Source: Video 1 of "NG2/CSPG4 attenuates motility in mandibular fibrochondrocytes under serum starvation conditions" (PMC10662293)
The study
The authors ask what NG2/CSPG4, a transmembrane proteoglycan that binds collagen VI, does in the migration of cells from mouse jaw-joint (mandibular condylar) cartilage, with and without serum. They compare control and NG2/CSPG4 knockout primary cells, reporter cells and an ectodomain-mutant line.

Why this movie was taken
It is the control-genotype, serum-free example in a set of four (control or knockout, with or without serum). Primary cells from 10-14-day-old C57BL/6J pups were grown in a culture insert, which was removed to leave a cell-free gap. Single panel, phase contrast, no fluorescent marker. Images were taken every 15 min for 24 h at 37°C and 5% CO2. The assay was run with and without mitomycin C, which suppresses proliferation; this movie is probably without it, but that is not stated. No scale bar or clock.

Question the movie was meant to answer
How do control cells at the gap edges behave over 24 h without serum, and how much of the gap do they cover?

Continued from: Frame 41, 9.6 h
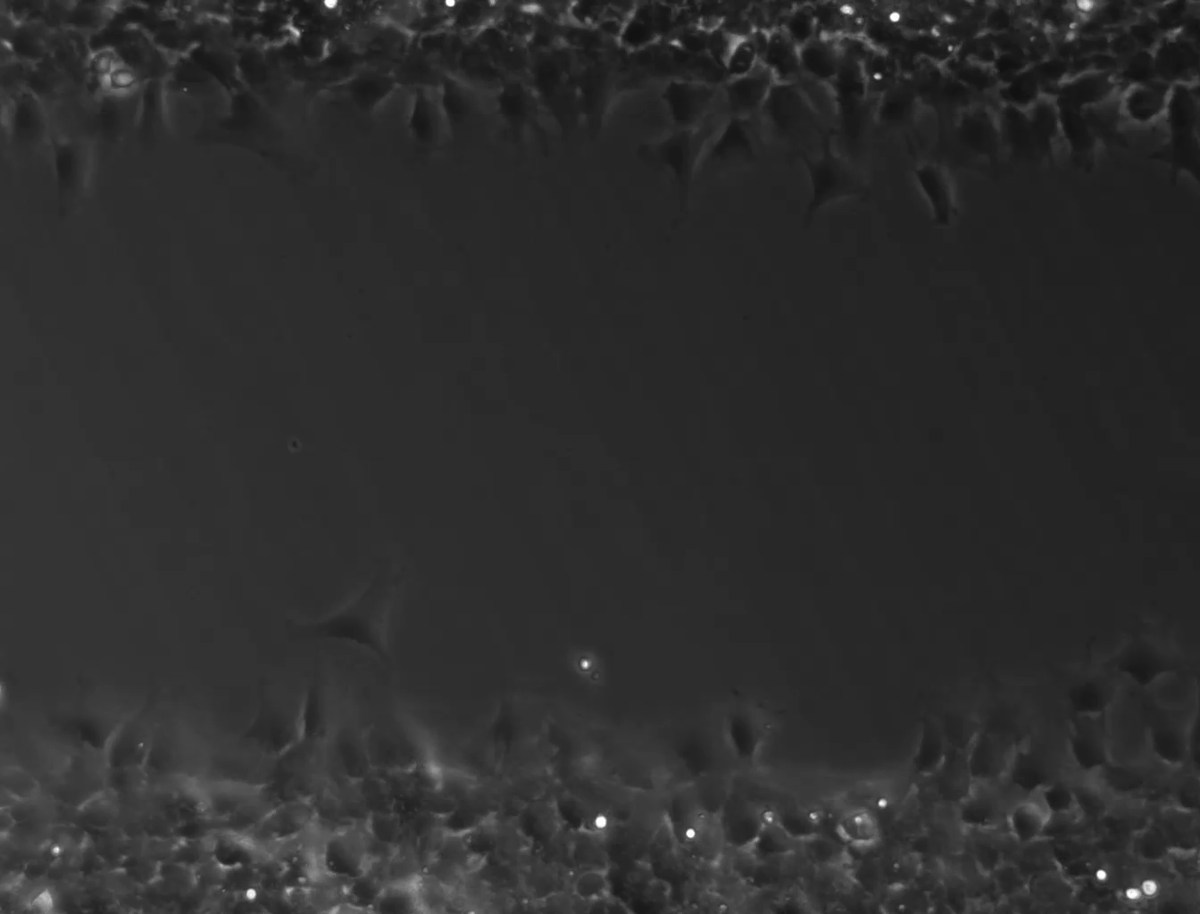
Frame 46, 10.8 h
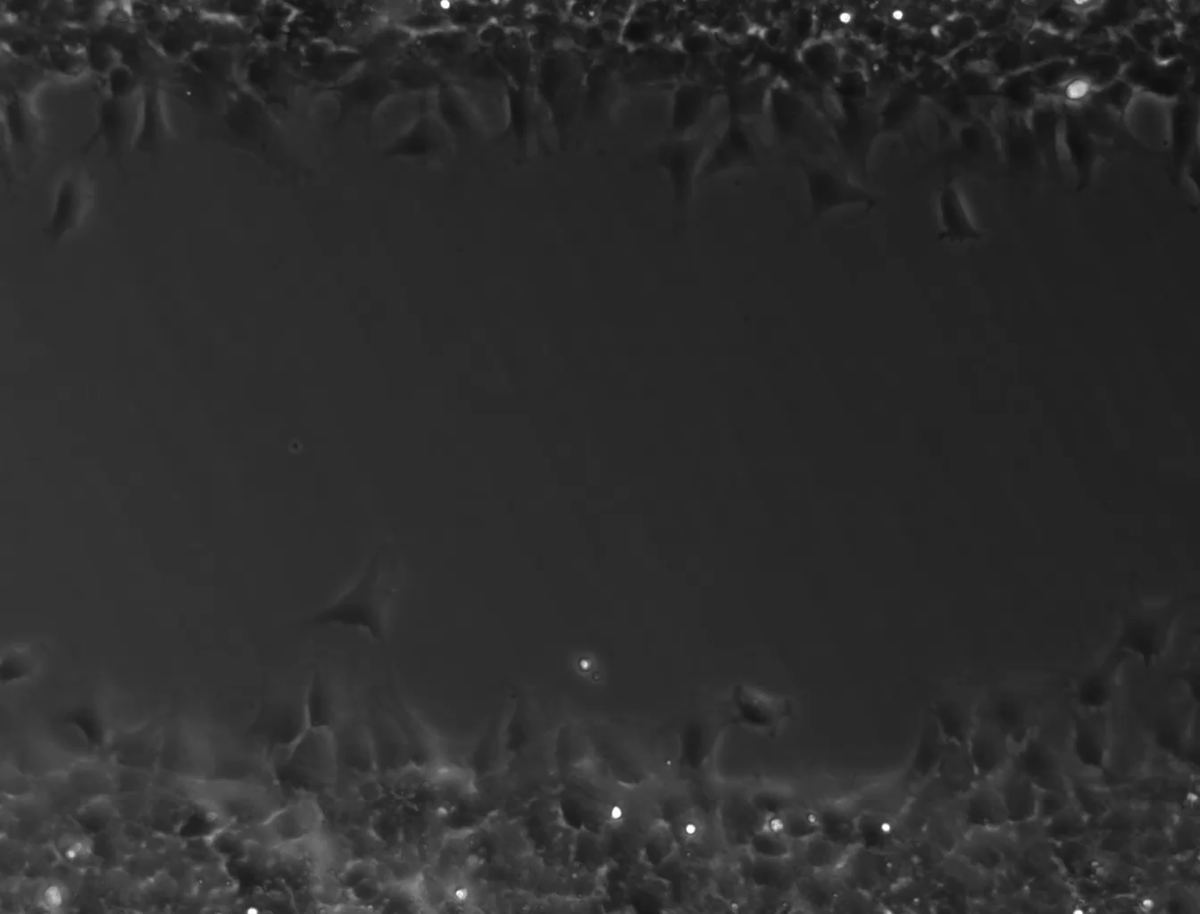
One mid-margin fibrochondrocyte shows how these cells leave the sheet. It stretches toward the gap with a narrow rear still reaching back until 10.3 h, then by 10.6 h the tail is gone and the body sits compact and further out. This fits rear adhesions yielding to actomyosin tension, so the stored stretch becomes forward movement. By 10.8 h the cell lies sideways with several short projections, so escape does not guarantee persistent direction. A neighbour behind it lengthens toward the gap.

Other leaders keep working individually. The narrow upper leader advances and broadens its front, another at the opposite end of that margin separates from the sheet, and the far-end lower leaders gain ground. The pioneer advances only slightly as its sideways arm shortens, weakly supporting the idea of competing traction.

The upper-edge pair flattens, and a ringed lower cell becomes lobed at 9.8 h and loses its rim by 10.1 h, consistent with continuing division. Coverage remains small.

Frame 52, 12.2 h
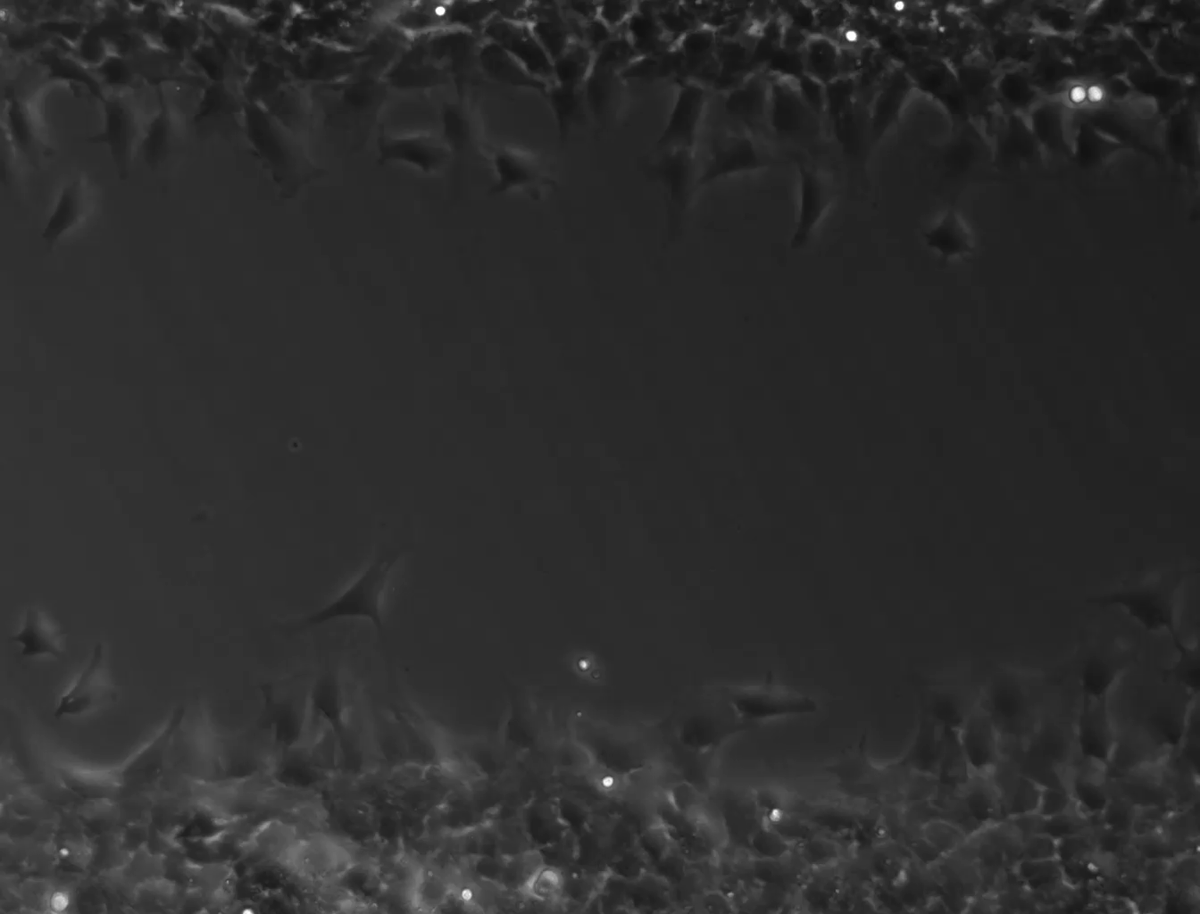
Fibrochondrocytes keep leaving the sheets one by one, and tension at the margin becomes visible. Near one end of the lower margin, a cell separates abruptly between 12.0 and 12.2 h. The sheet behind it is then bowed inward, with a stretched cell on its flank, probably because cell-cell or matrix links gave way and the edge recoiled. Another cell emerges from the upper sheet around 12.0 h.

Leaving the sheet does not fix direction. The mid-margin escapee stretches parallel to the edge and gains almost no ground. The pioneer also stalls as its sideways arm lengthens again, while an upper triangular cell narrows into a spindle facing the gap. The narrow upper leader advances, then becomes star-shaped.

Division persists: a lower-sheet cell rings at 11.5 h, pairs at 12.0 h and flattens by 12.2 h. An upper-sheet cell, round for more than an hour, separates into two bodies at 11.5 h that stay round through 12.2 h, so they are slow to re-adhere or are failing to. At mid-movie, most of the gap remains open.

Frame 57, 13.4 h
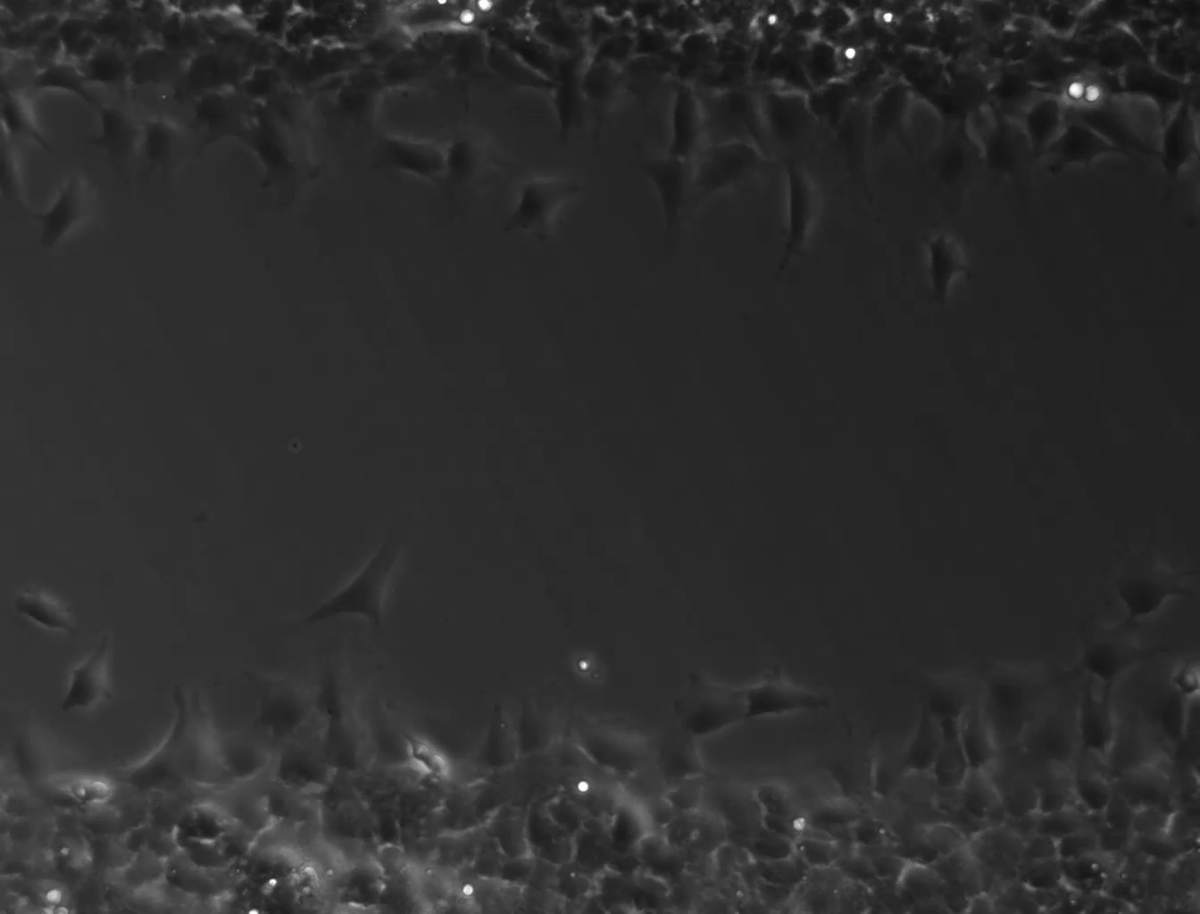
Division recurs at the invasive edge, in three lower-margin cells at nearly the same time. Near the pioneer, a fibrochondrocyte rings by 13.0 h and becomes lobed by 13.4 h, and a far-end edge cell follows a similar course. A third, in the inward-bowed margin, turns refractile and lobed by 13.4 h. All are probably mitotic, though retraction is possible until daughters spread. Facing open space evidently does not take these cells out of the cycle.

The star-shaped upper leader shows that lost direction can be recovered: from about 12.5 h it tapers toward the gap and its body advances, probably as one protrusion wins and the sideways ones lose adhesion. Another upper escapee also moves outward. The pioneer, still two-armed, barely moves, consistent with balanced traction. The mid-margin escapee gains little ground too, while its follower catches up and appears to touch it by 13.4 h, so gaps between cells can close again.

The upper-sheet pair is still round almost two hours after separating, far longer than other daughters took to flatten, so failed re-adhesion or death is becoming more likely. Most of the gap remains open.

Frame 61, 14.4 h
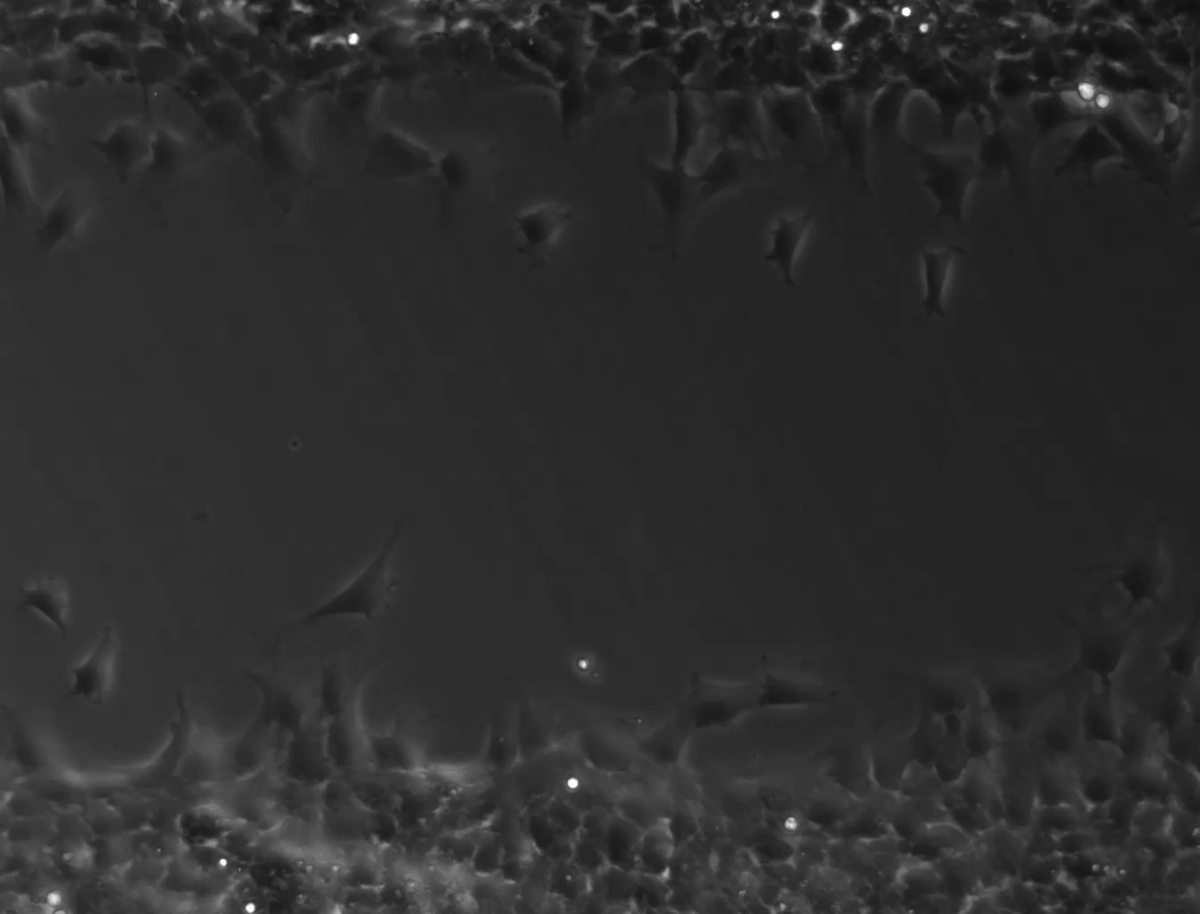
Rear release drives the clearest advance. An upper spindle-shaped fibrochondrocyte stays stretched until 13.7 h, shortens at 13.9 h and is compact by 14.2 h; its trailing end moves much further than its front, which then sends out a new small point. As with the earlier mid-margin escape, actomyosin tension probably overcomes ageing rear adhesions. The leading upper cell creeps outward, its sideways arm withdrawing, while a broad triangular cell emerges behind it, so space opened by a leader is being followed individually.

Mitosis again recycles edge cells. At the far end of the upper edge, an elongated cell rounds by 13.9 h, is a pair at 14.2 h and is losing its rim by 14.4 h. The three lobed lower-edge cells flatten by about 13.9 h, supporting division; a spread cell near the far-end one now faces the gap. The persistently round upper pair still has not spread, favouring failed re-adhesion or death. The pioneer and the touching mid-margin cells barely advance, and most of the gap stays open.

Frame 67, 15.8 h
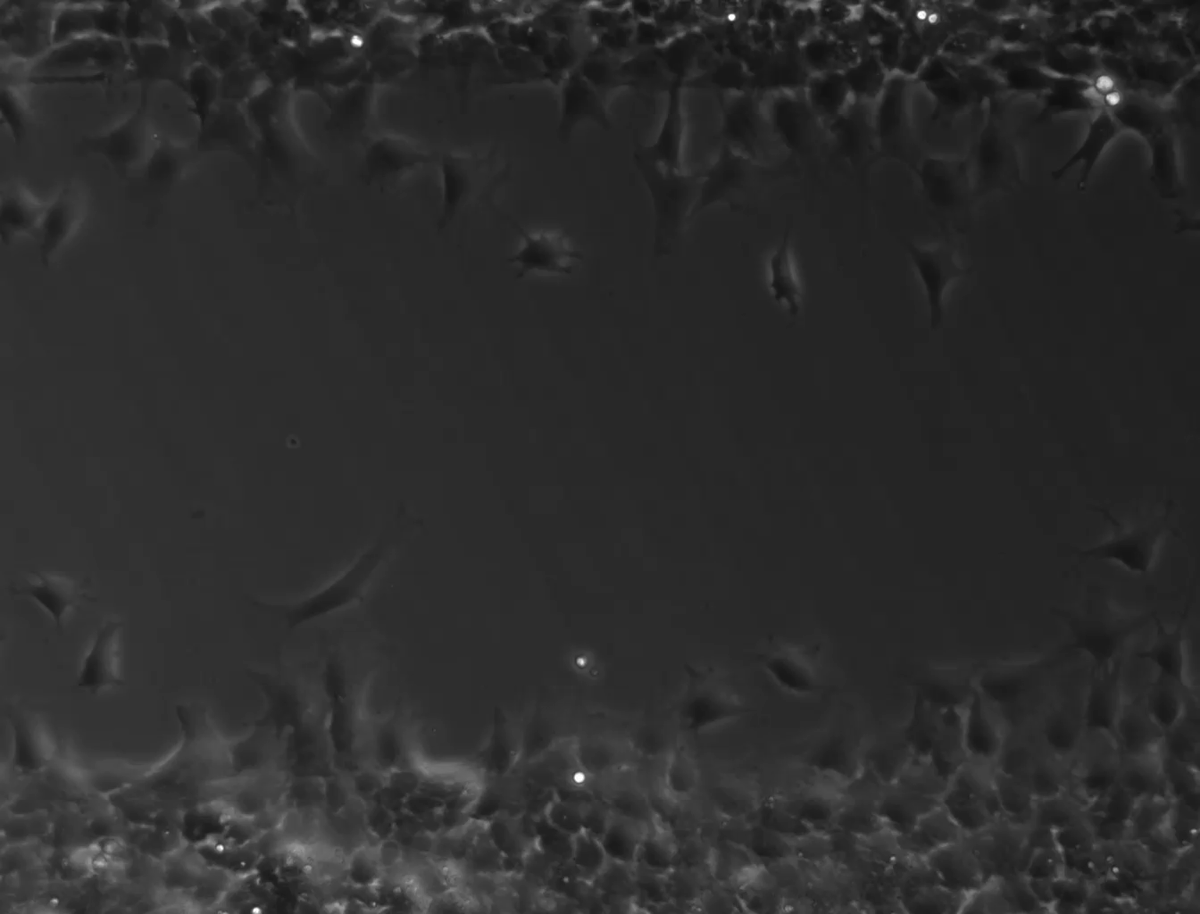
The fibrochondrocytes advance mainly by changing attachments one cell at a time, and contacts between them prove temporary. The touching mid-margin pair stays joined until about 15.4 h. By 15.6 h the outer cell is compact and separated, slightly further out, so tension probably pulled the contact or its anchorage loose. At the opposite end of the upper margin, a stretched cell leaves the sheet and settles beside an earlier escapee by about 15.6 h, another likely case of rear release.

Two upper escapees gain ground while repeatedly contracting, re-extending and becoming spiky, consistent with protrusions sampling the substrate between short pulls. The leading upper cell barely advances: its tip stays outward while its rear spreads into a broad triangle. The pioneer stretches into a bipolar spindle without net gain, again suggesting opposing traction. The far-end lower leader does advance.

The inward-bowed margin becomes shallower as its flank cell spreads, suggesting partial repair. The round upper pair remains unspread, and I see no clear division among gap-edge cells. Most of the gap remains open.

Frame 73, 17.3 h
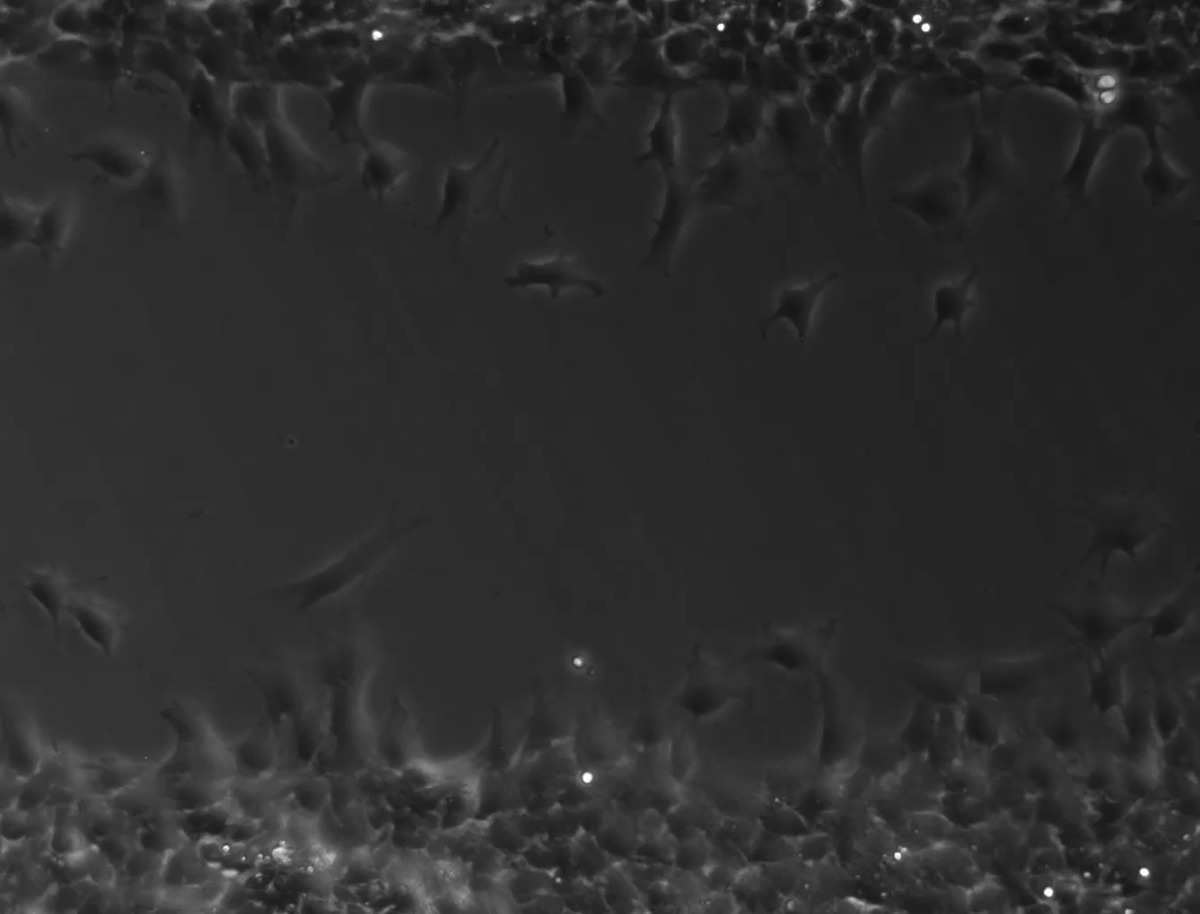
Rear retraction and re-extension keep moving the fibrochondrocytes out in short steps, while the sheet they left falls back. The upper margin's median edge drops from about 7% to 3-4% of the gap width beyond its starting line between 15.8 and 16.3 h, leaving smooth arcs, probably because departing leaders no longer hold the edge forward.

The leading upper cell keeps its front almost in place until its drawn-out rear shortens between 17.0 and 17.3 h, leaving a compact, spiky body slightly further out. A neighbouring escapee contracts by 16.3 h, then re-spreads into a three-pointed shape, also further out. A third gains ground but stretches parallel to the edge, so displacement does not require stable outward polarity.

The pioneer's rearward arm withdraws from about 16.6 h, yet its body gains little, so balanced traction alone may not explain its stall; a weakly gripping front is another possibility. The far-end leader advances.

Contacts re-form too. The cell that left the bowed margin contracts by 16.3 h, re-elongates and appears to touch its neighbour by 17.3 h. Mid-margin, a follower stretches to the recently separated escapee. Deep in the lower sheet, a cell ringed at 16.8 h is a pair at 17.0 h and flat by 17.3 h. Most of the gap remains open.

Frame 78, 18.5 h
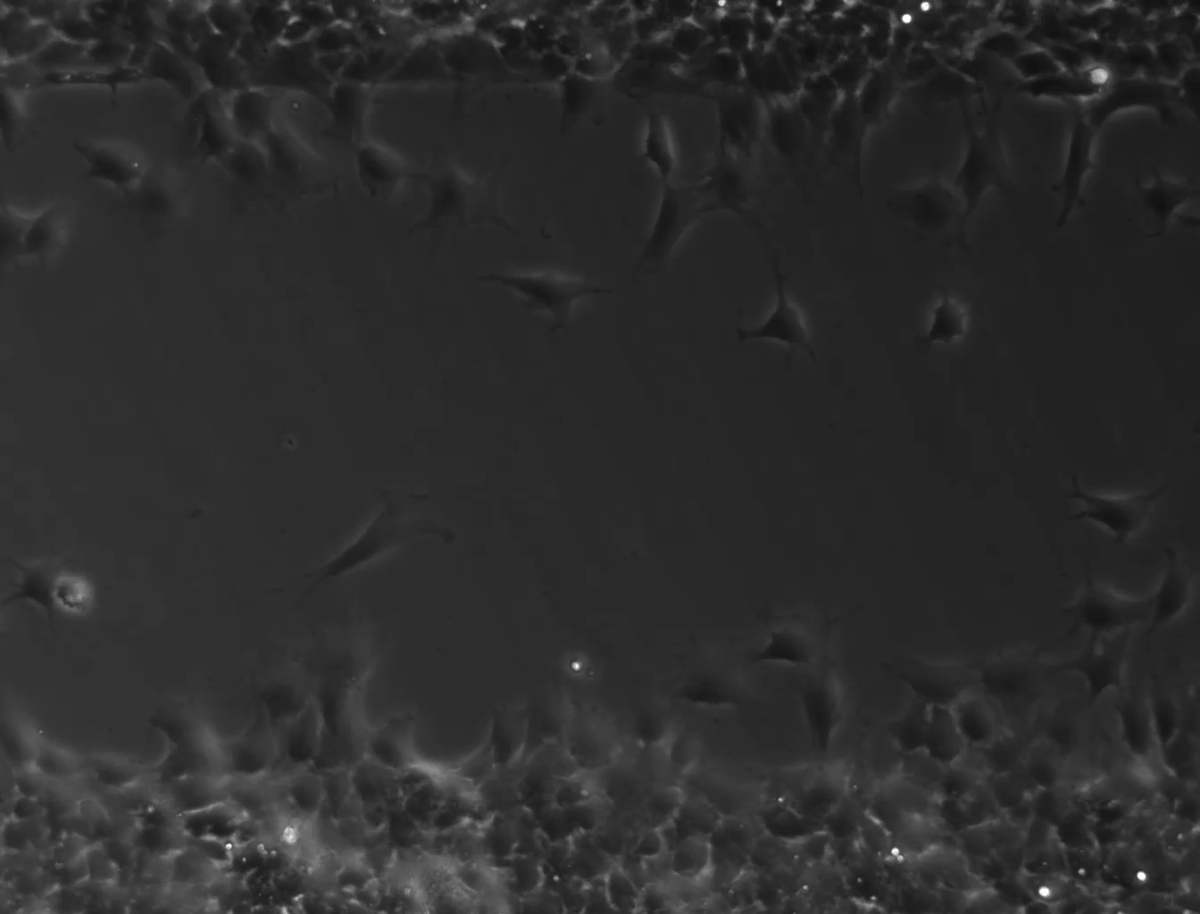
A fibrochondrocyte already out in the gap suddenly gives up its spread shape. The inner cell of the touching pair beyond the bowed margin is elongated until 18.0 h, shortens by 18.2 h and is a refractile, irregular sphere at 18.5 h, still against its partner. Its rough, unevenly bright outline differs from the smooth spheres of earlier dividing cells, so cortical contraction with loss of adhesion fits at least as well as mitotic entry; death is also possible until it re-spreads or daughters appear.

The pioneer finally gains ground: its front broadens and forks from about 17.8 h, and its body follows, gaining about 5% of the gap width in this interval while a thin rear strand trails behind. A better-gripping, wider front would fit my weak-front idea, although adhesions are not visible. The far-end leader also advances. In mid-margin, the follower shortens away from the sheet, probably by rear release.

Upper escapees gain little. The leading cell elongates, then compacts by 18.2 h, while its three-pointed neighbour sends a thin strand back toward cells behind it. The unspread upper pair now shows only one bright body, its fate unclear. Most of the gap remains open.

